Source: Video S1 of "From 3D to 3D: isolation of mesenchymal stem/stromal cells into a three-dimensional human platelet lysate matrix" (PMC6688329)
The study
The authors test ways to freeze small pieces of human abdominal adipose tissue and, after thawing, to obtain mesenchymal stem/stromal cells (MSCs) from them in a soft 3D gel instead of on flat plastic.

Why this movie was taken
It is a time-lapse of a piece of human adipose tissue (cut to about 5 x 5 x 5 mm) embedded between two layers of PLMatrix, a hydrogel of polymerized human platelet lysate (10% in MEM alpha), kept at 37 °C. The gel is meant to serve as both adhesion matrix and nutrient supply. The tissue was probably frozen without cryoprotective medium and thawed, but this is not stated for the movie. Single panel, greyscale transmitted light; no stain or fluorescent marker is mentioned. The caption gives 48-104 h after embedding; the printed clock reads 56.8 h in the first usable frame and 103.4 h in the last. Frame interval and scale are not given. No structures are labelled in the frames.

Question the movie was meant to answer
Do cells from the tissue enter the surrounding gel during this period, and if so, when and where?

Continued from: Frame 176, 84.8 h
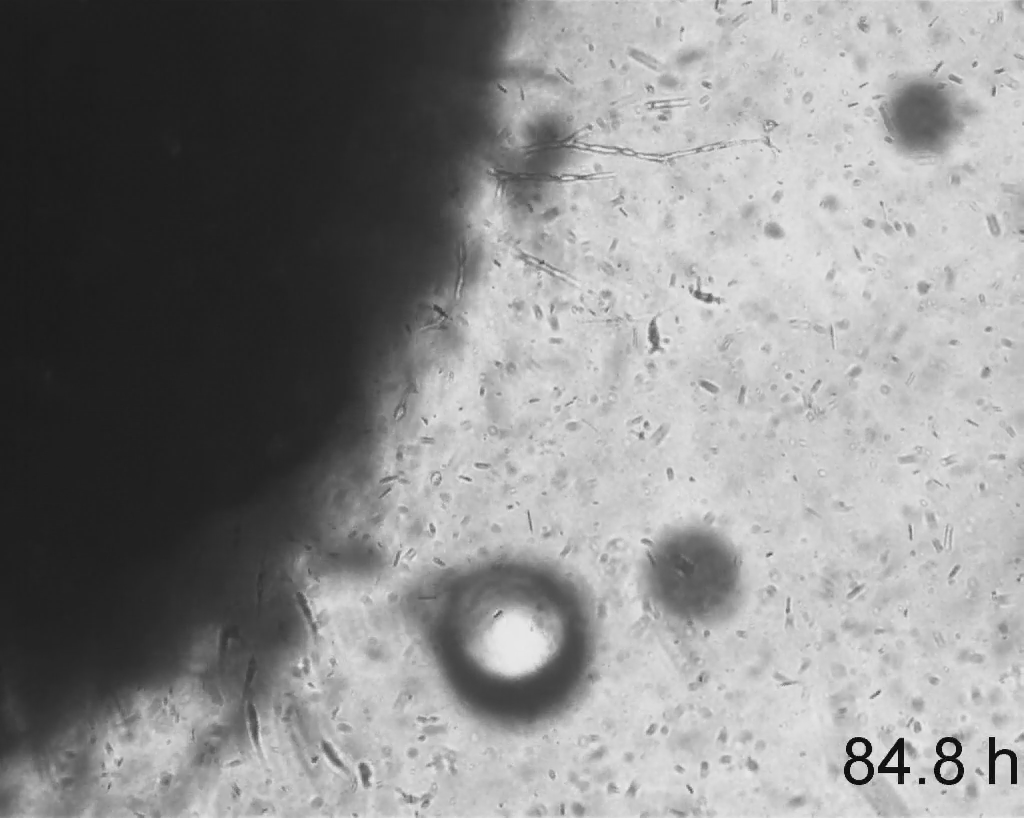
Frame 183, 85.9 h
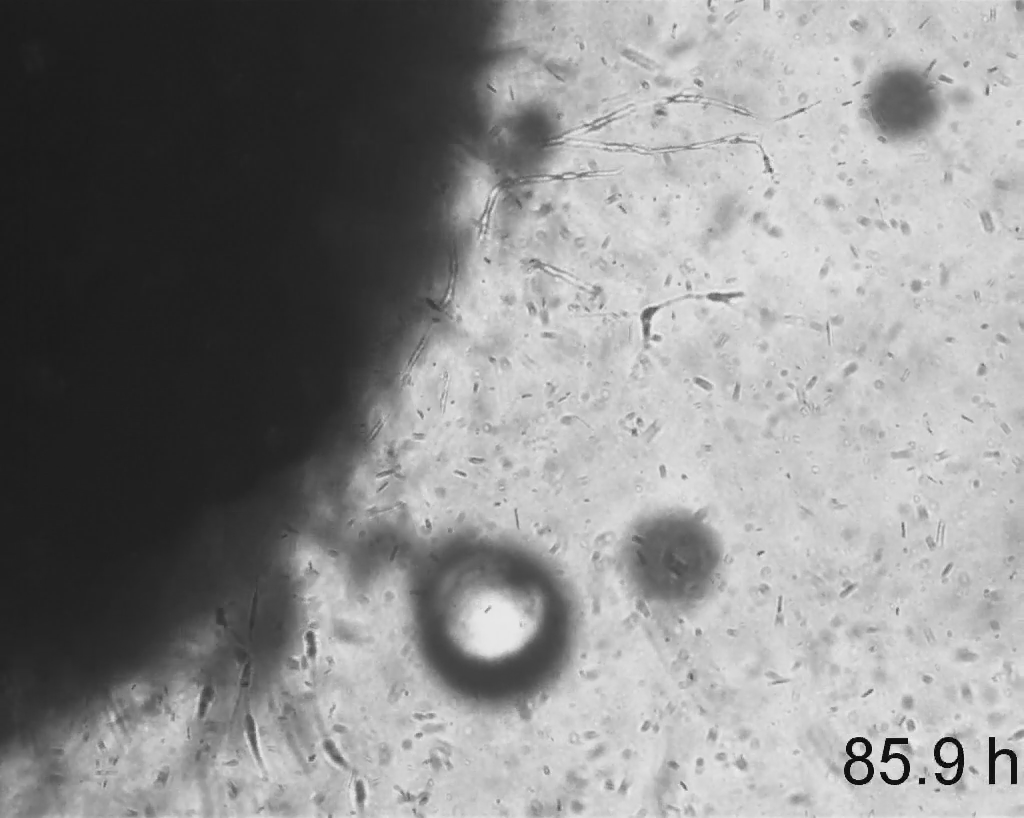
Two stromal cells below the recess now look as if they divide, the first convincing sign of proliferation in the gel. The rounded one pinches into two touching bodies at about 85.0 h. They stretch along one line and draw apart by 85.5 h, one heading back along the margin and the other away from it. Its neighbour on the margin becomes two-lobed at 85.1 h, then a long spindle, and two spindles lie in its place by 85.8 h. Rounding, pinching and parting within about an hour fits mitosis and cytokinesis. Chromosomes are unseen, so overlap is not excluded. In 3D collagen, mitotic cells tend to divide along their long axis [PMC4872764], and these pairs also separate lengthwise.

Beyond the recess, the two compact cells lengthen from about 85.1 h, and by 85.9 h a thin arc joins them. Since they were probably already two cells, this is likely a process reaching across.

Under the bulge, a second track now fans out above the chain from the same exit, with a separate spindle beyond its tip, while the chain's leading end bends sharply. A small focus change near 85.4 h may sharpen some cells. Cells at the lower lobe stay put, some becoming thicker.

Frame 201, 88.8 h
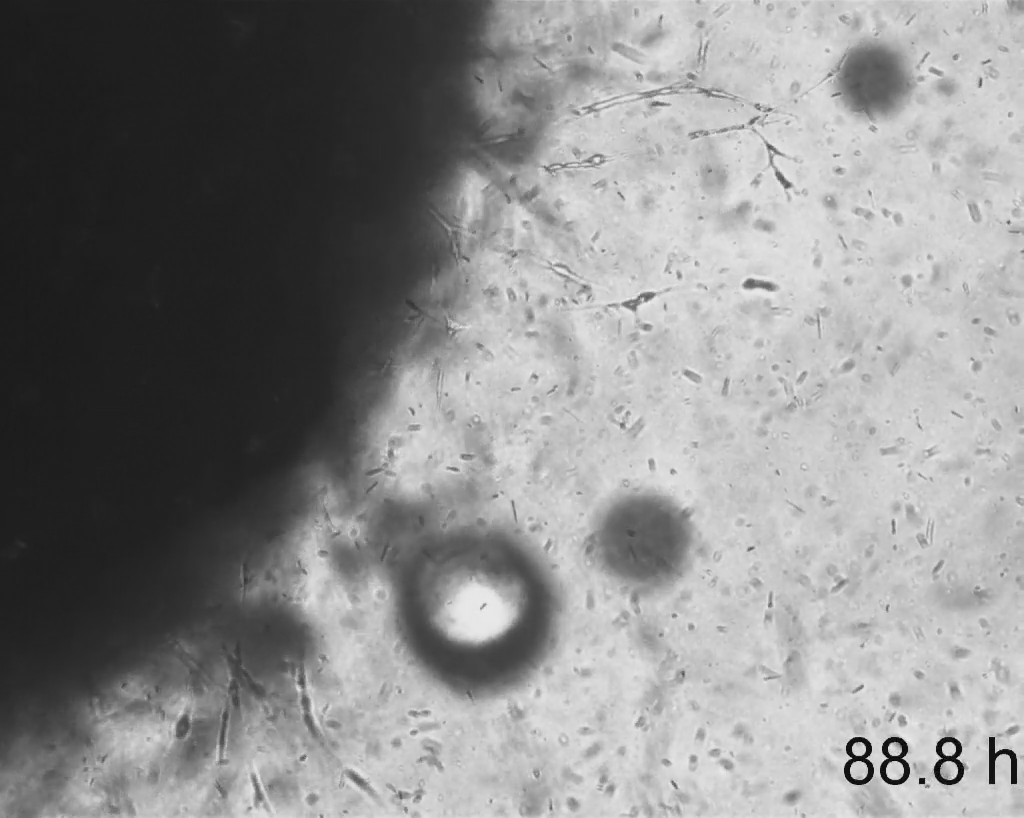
Stromal cells keep dividing while the chains loosen into single migrants. At the lower lobe, two neighbouring cells shorten and round together near 86.9 h. Each is two-lobed by about 87.1-87.2 h and stretches lengthwise, and during the next hour or so two bodies move apart in each place, so both probably divided. Crowded neighbours make the pairing less certain here.

Beyond the recess the sequence is clearer. The arc between the two cells thins and their main bodies separate after about 87.8 h. The inner, three-cornered cell draws in its arms and rounds by 88.3-88.5 h, pinches into two joined bodies by 88.7 h, and re-extends fine processes at both ends by 88.8 h. This looks like cytokinesis caught in progress. The outer cell stays compact and dark.

Under the bulge, both tracks lose their visible link to the tissue; the lower one breaks into separate pieces, though focus may hide some connections. Its leader, bent since 85.9 h, branches from about 87.4 h and by 88.8 h almost meets the upper track's tip, as cells probing for new adhesions would. At the recess, the outward arm holds on until about 88.3 h, then its front pulls free as a spindle.

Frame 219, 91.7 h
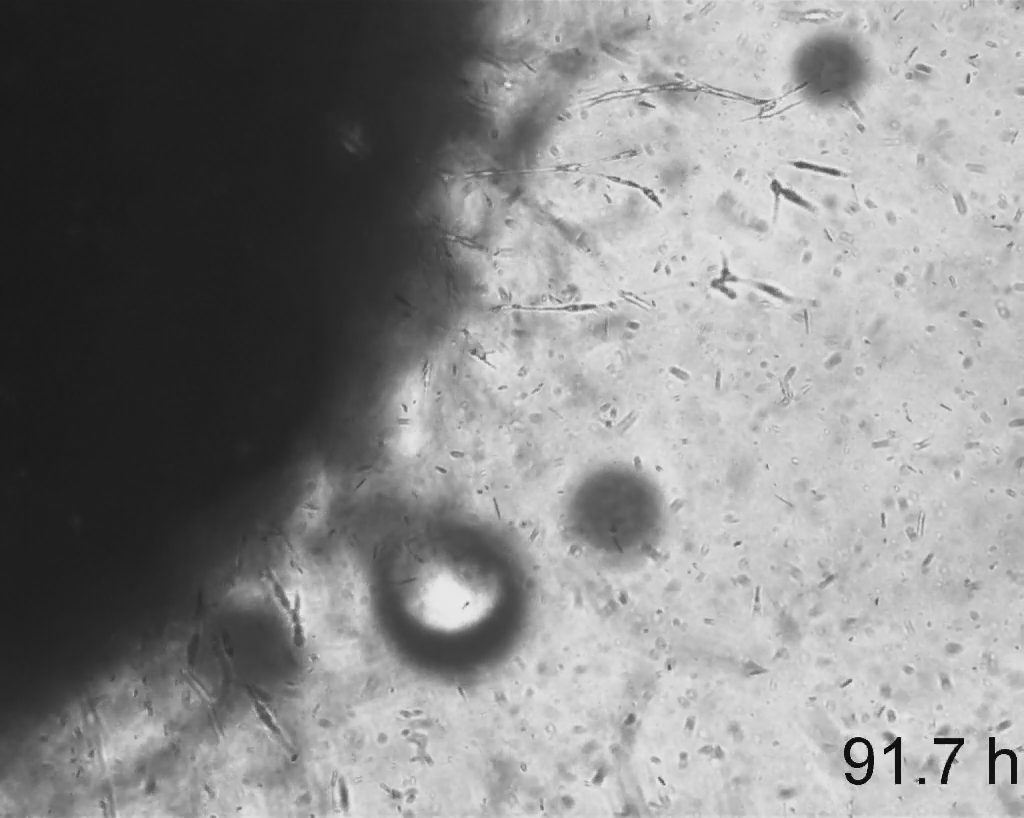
Stromal cells beyond the recess are multiplying in place. The pinched inner cell stretches into two spindles end to end, and by about 89.8 h only a fine thread joins them; the rear one stays toward the tissue and the front one moves on. The outer cell then repeats the sequence: it is a round ring at 90.1 h, two-lobed at 90.3 h, elongated, and by about 91.1 h two joined bodies. Its nearer part runs into the advancing front cell, making the star-shaped cluster seen at 91.7 h, while the other lies just beyond. Both sequences fit mitosis followed by re-spreading, though no chromosomes are visible.

Under the bulge, the branched leader separates from the upper track by about 90.2 h as two joined arms, which become two spindles by 91.7 h. No rounding preceded this, so at least two overlapping cells is the simpler reading. Behind it, the lower track lengthens again, with a fine connection to the tissue, consistent with followers reusing the route.

Below the recess, a curved process extends at 90.7-91.2 h but is largely gone by 91.7 h, probably a withdrawn probe. Near and far inclusions drift toward the tissue equally, so the gel does not compact measurably in this interval.

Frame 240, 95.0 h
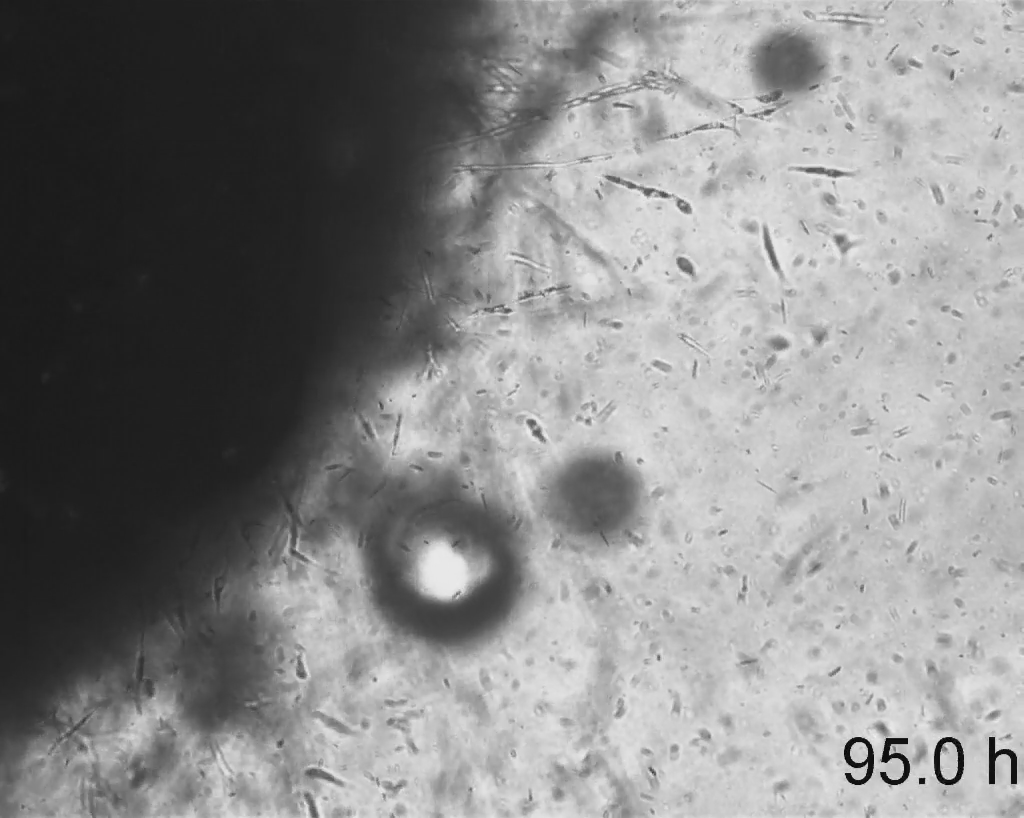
Stromal cells are now dispersing as single migrants, and one below the recess gives the clearest crawl so far. This small spindle travels steadily away from the tissue, about three body lengths by 95.0 h, while inclusions nearby drift inward; it must be moving itself rather than riding the gel. It thickens after about 94 h, probably between strides.

Beyond the recess, the star-shaped cluster opens by about 92.3 h into two cells, probably the front cell and the nearer product of the outer cell's recent division, so three cells now lie where two did at 90 h. The lower spindle under the bulge bends and also resolves into two by 92.3-92.8 h. It did not round first, so overlapping cells seem likelier, but many mesenchymal cells in 3D collagen stay elongated through mitosis [PMC4872764], so division is not excluded. Some cells blur, perhaps by crawling to another depth, though focus also shifts.

Under the bulge, the lower track's front cell breaks free, and another elongated cell appears beneath the upper track. Fresh spindles line the margin below the recess, so the tissue is still supplying migrants.

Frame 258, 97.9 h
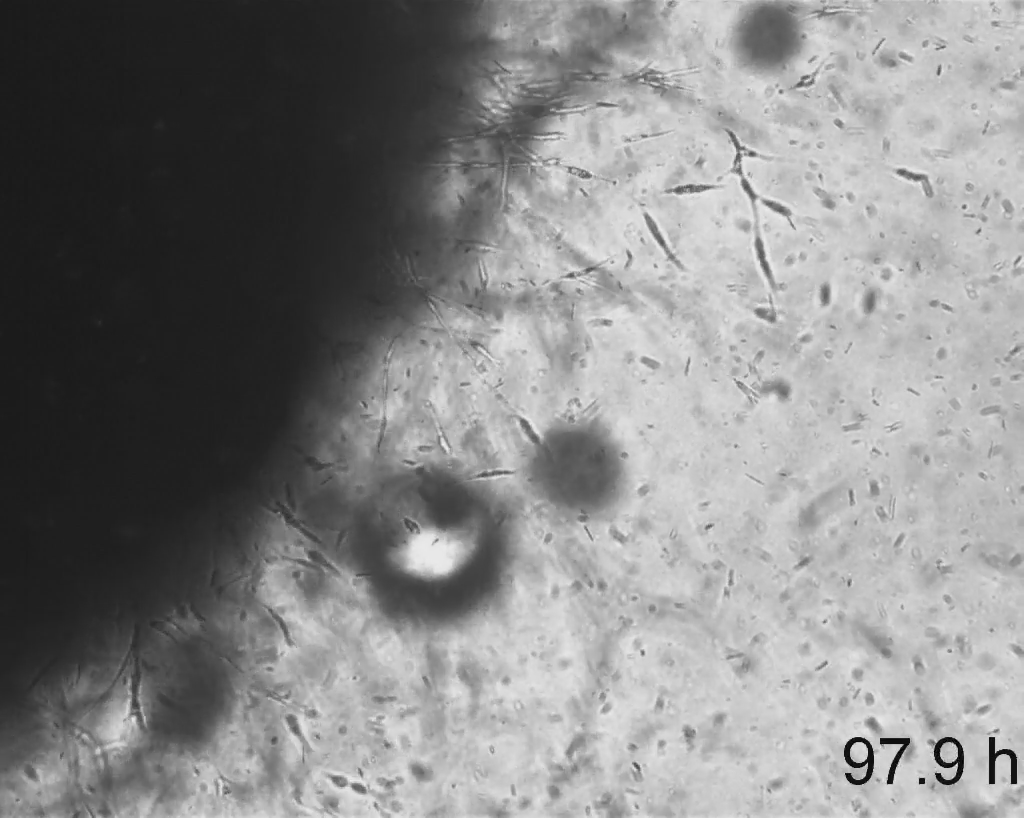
Dispersed stromal cells are linking into a branched, end-to-end chain beyond the recess while some of them divide. By about 96.0 h one cell's long process reaches the outer spindle; by 97.0 h they part, and the spindle moves outward. The remaining star-shaped cell extends the other way, joining the upright spindle and others by 97.9 h. Mesenchymal cells often contact neighbours through fine processes, but cadherin junctions cannot be seen here, and overlap in depth could mimic joining.

A nearby short spindle is round at 97.5 h, two-lobed at 97.8 h and elongated again at 97.9 h. The upright spindle rounds at the same time and shows two bodies in line by 97.8 h. Both are probably dividing, with daughters not yet parted, so division adds cells to the chain.

Below the recess, the small crawler lengthens, reaches the edge of the droplet by about 96.5 h and then stalls relative to it, perhaps obstructed. A thin line behind it may be its tail or a follower. More spindles now occupy the gel between this crawler and the lower lobe, including one long process from the tissue, and a denser brush fans out under the bulge. Emergence is therefore broadening along the margin, although sharper focus may add some cells.

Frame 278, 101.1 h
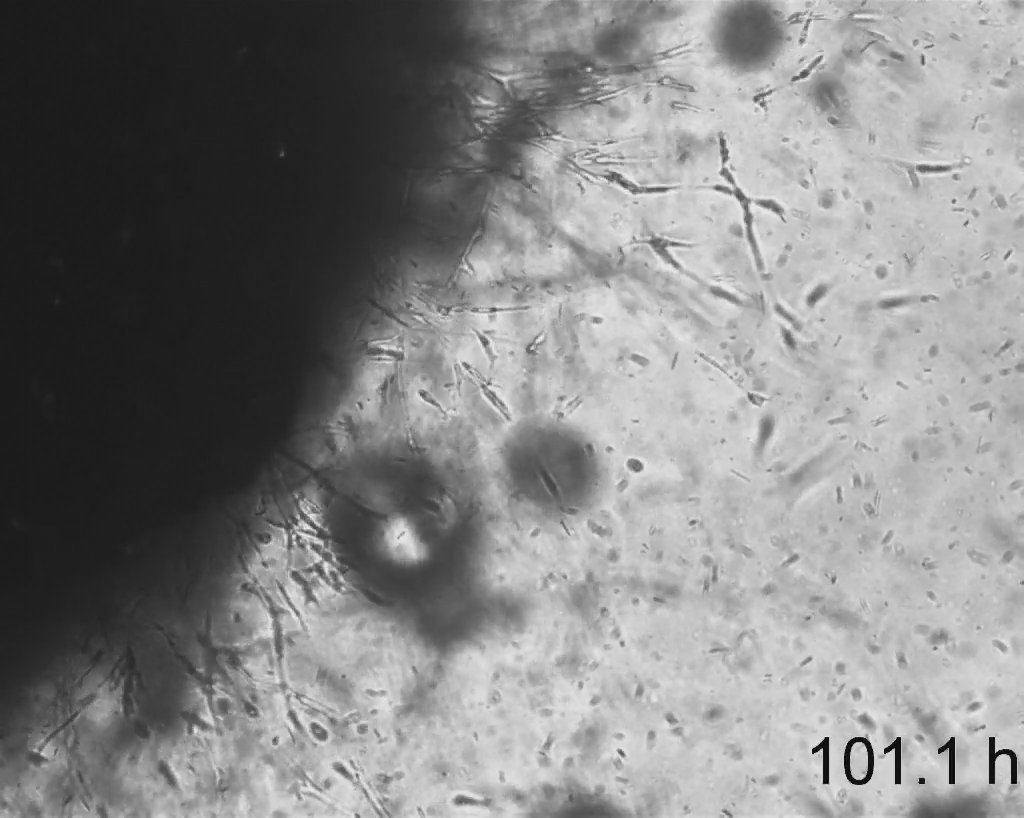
Stromal outgrowth is now concentrating along the margin beside the large droplet. From about 99.5 h many spindles emerge there, and by 101.1 h they form a dense, overlapping brush reaching its edge, with long processes extending toward the lower lobe. Probably a stock of cells reached the surface together, with division perhaps adding to them.

The small crawler was not blocked, as I suggested at 97.9 h: it passes across the smaller droplet's shadow, probably above or below it, while new spindles follow. A second spindle crosses faster, apparently becoming the compact oval body beyond the droplet by 100.6 h.

Beyond the recess, both cells that rounded near 97.5 h now lie as two spindles end to end, the upright pair apart by about 98.4 h and the other by 99.0 h. This strengthens the division reading. One of that second pair stays on the branched chain; the other draws back toward the tissue by 100.0 h, then a process spans the gap again by 101.1 h, so the contact is reversible. Nearby, a small cell crawls outward and overlaps a spindle by about 99.4 h, giving it a many-armed look.

A dark, blurred mass appears below the large droplet at 100.0 h; displaced lipid is one possibility.

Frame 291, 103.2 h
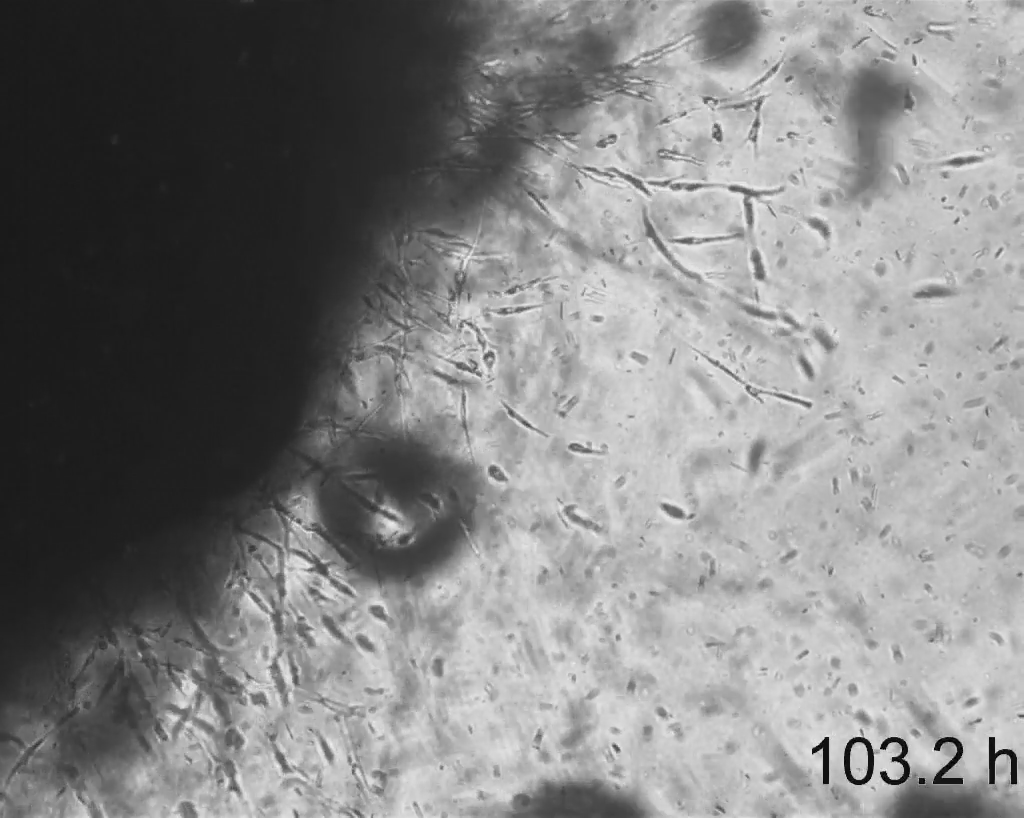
Stromal cells are now leaving the margin on a broad front. The brush beside the large droplet loosens as its spindles fan out, and by 103.2 h several, including compact bodies, lie separately in the gel. The zone below the recess also fills with crossing cells. From there, one cell moves outward at 102.2-102.9 h as a rounded body trailing a long process, then parts from it, probably by rear retraction. The oval body travels steadily away from the tissue and lengthens, confirming it as a motile cell.

Beyond the recess, reversible contacts become a ladder-like mesh. The many-armed form opens into two cells: one rounds near 101.6-101.8 h and re-extends without a clear split, the other lengthens into a cross-link that reaches the upright cell by about 102.7 h and persists to 103.2 h. A slender arch to the bulge's brush lasts about an hour, then is lost. Whether these contacts are true junctions remains unproven. Near that brush a cell rounds at 102.7-103.0 h and is oval by 103.2 h, perhaps entering division.

The dark mass and smaller droplet vanish between 102.9 and 103.2 h, while cells stay. Both are therefore probably material outside the cells' plane, and lipid released into the gel now seems less likely.

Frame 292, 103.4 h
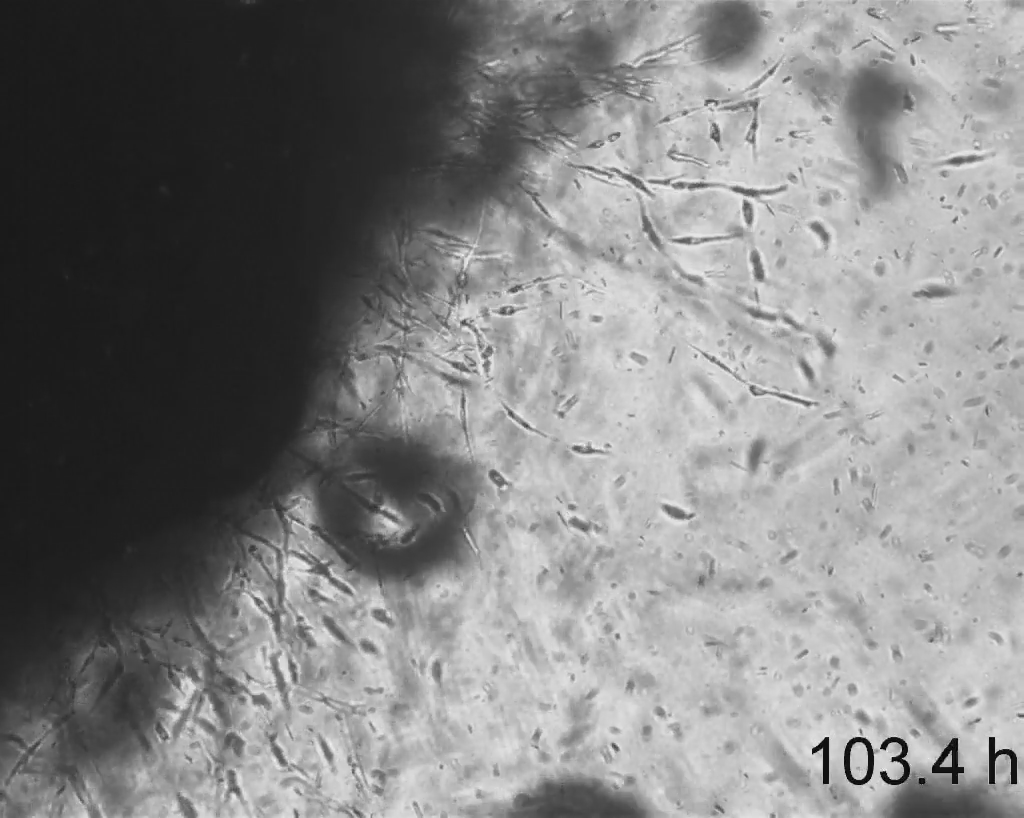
Stromal cells keep probing and crawling in the last twelve minutes or so, with little net change. Below the recess, one spindle's front now reaches almost to the compact cell ahead through a fine process, probably another exploratory contact. The ladder-like mesh beyond the recess holds, including its cross-link, and the brush beside the large droplet shifts only slightly. Near the bulge's brush, the cell that rounded at about 102.7-103.0 h now appears as two small bodies in line. This matches the earlier sequences of rounding, pinching and parting, so it is probably a division, though no later frame can settle it.

The movie thus answers its question: cells do enter the gel. Processes appear from about 63 h and whole cells are free by 69-72 h, first at the recess and under the bulge, then at the lower lobe, and finally along most of the visible margin. Migratory cells clearly survived in the tissue. Their spindle shape and crawling fit MSCs, but also fibroblasts, and several probable divisions add to their number.

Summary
Stromal cells inside the thawed fat survived, reached its surface, crawled into the platelet-lysate gel and probably divided there. This gel probably supplied both growth factors and a fibrin mesh to grip. From 56.8 to about 63 h no cell was recognizable outside the tissue, perhaps because cells were still freeing themselves from their matrix. Fine processes then appeared in the recess and, by about 67 h, under the bulge, and whole cells let go by about 69-72 h. Their front extension, rear release and probing fit mesenchymal crawling. By 75-80 h followers lined up behind leaders, and from about 77.5 h the lower lobe became a second exit region. From about 84.8 h several cells in the gel rounded, pinched into two and parted, which fits mitosis although no chromosomes are visible. From about 88 h the chains loosened into single migrants, which later touched and parted. After about 97 h emergence broadened, and by 103.4 h spindles lined most of the visible margin, with a branched mesh farther out. Tissue and gel drifted across the field together; measured against the gel, the tissue edge did not retreat.

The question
Yes: cells enter the gel during this period, and the movie shows this clearly. The margin at 56.8 h has no recognizable migrants; processes begin at about 63 h and detached cells lie in the gel by 71.8 h. The 75.5 h frame shows the first exits at the recess and under the bulge, 84.8 h shows the lower lobe active as well, 95.0 h shows dispersed single cells, and 103.4 h shows broad outgrowth. Timing and place are answered only partly: rounded or out-of-plane cells could have left earlier, and one margin of one piece is seen. Later cell numbers reflect probable division as well as exit. Without markers, the cells could be MSCs or fibroblasts, and the tissue's freezing history remains uncertain.

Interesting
1. Early cells leave at a few sites, and followers use the same paths. Vessels or septa may guide exit, or leaders may loosen the fibrin. I am fairly confident of the clustering, less so of the cause. Vessel and stromal labelling before imaging, and protease inhibitors, would test this.

2. Cells in the gel appear to divide within a day of leaving, near 85 and 87 h, at 88.5 and 90.1 h and near 97.5 h, sometimes two neighbours at once. Each rounds, becomes two-lobed and parts lengthwise within one to two hours. Other cells round without splitting, and some apparent splits were two cells crossing, so shape alone can mislead. A histone label or EdU would count true divisions, and tracking sisters would show whether paired timing reflects shared birth.

3. Cells beyond the recess make reversible contacts, ending in a ladder-like mesh at 103.4 h. Some links join probable sister cells, others join cells that arrived separately. This might coordinate spacing or begin a network; touching in projection is clear, true junctions are not. Confocal imaging with membrane labels, N-cadherin staining and blocking would test it, and endothelial and pericyte markers would show whether vascular cells take part.

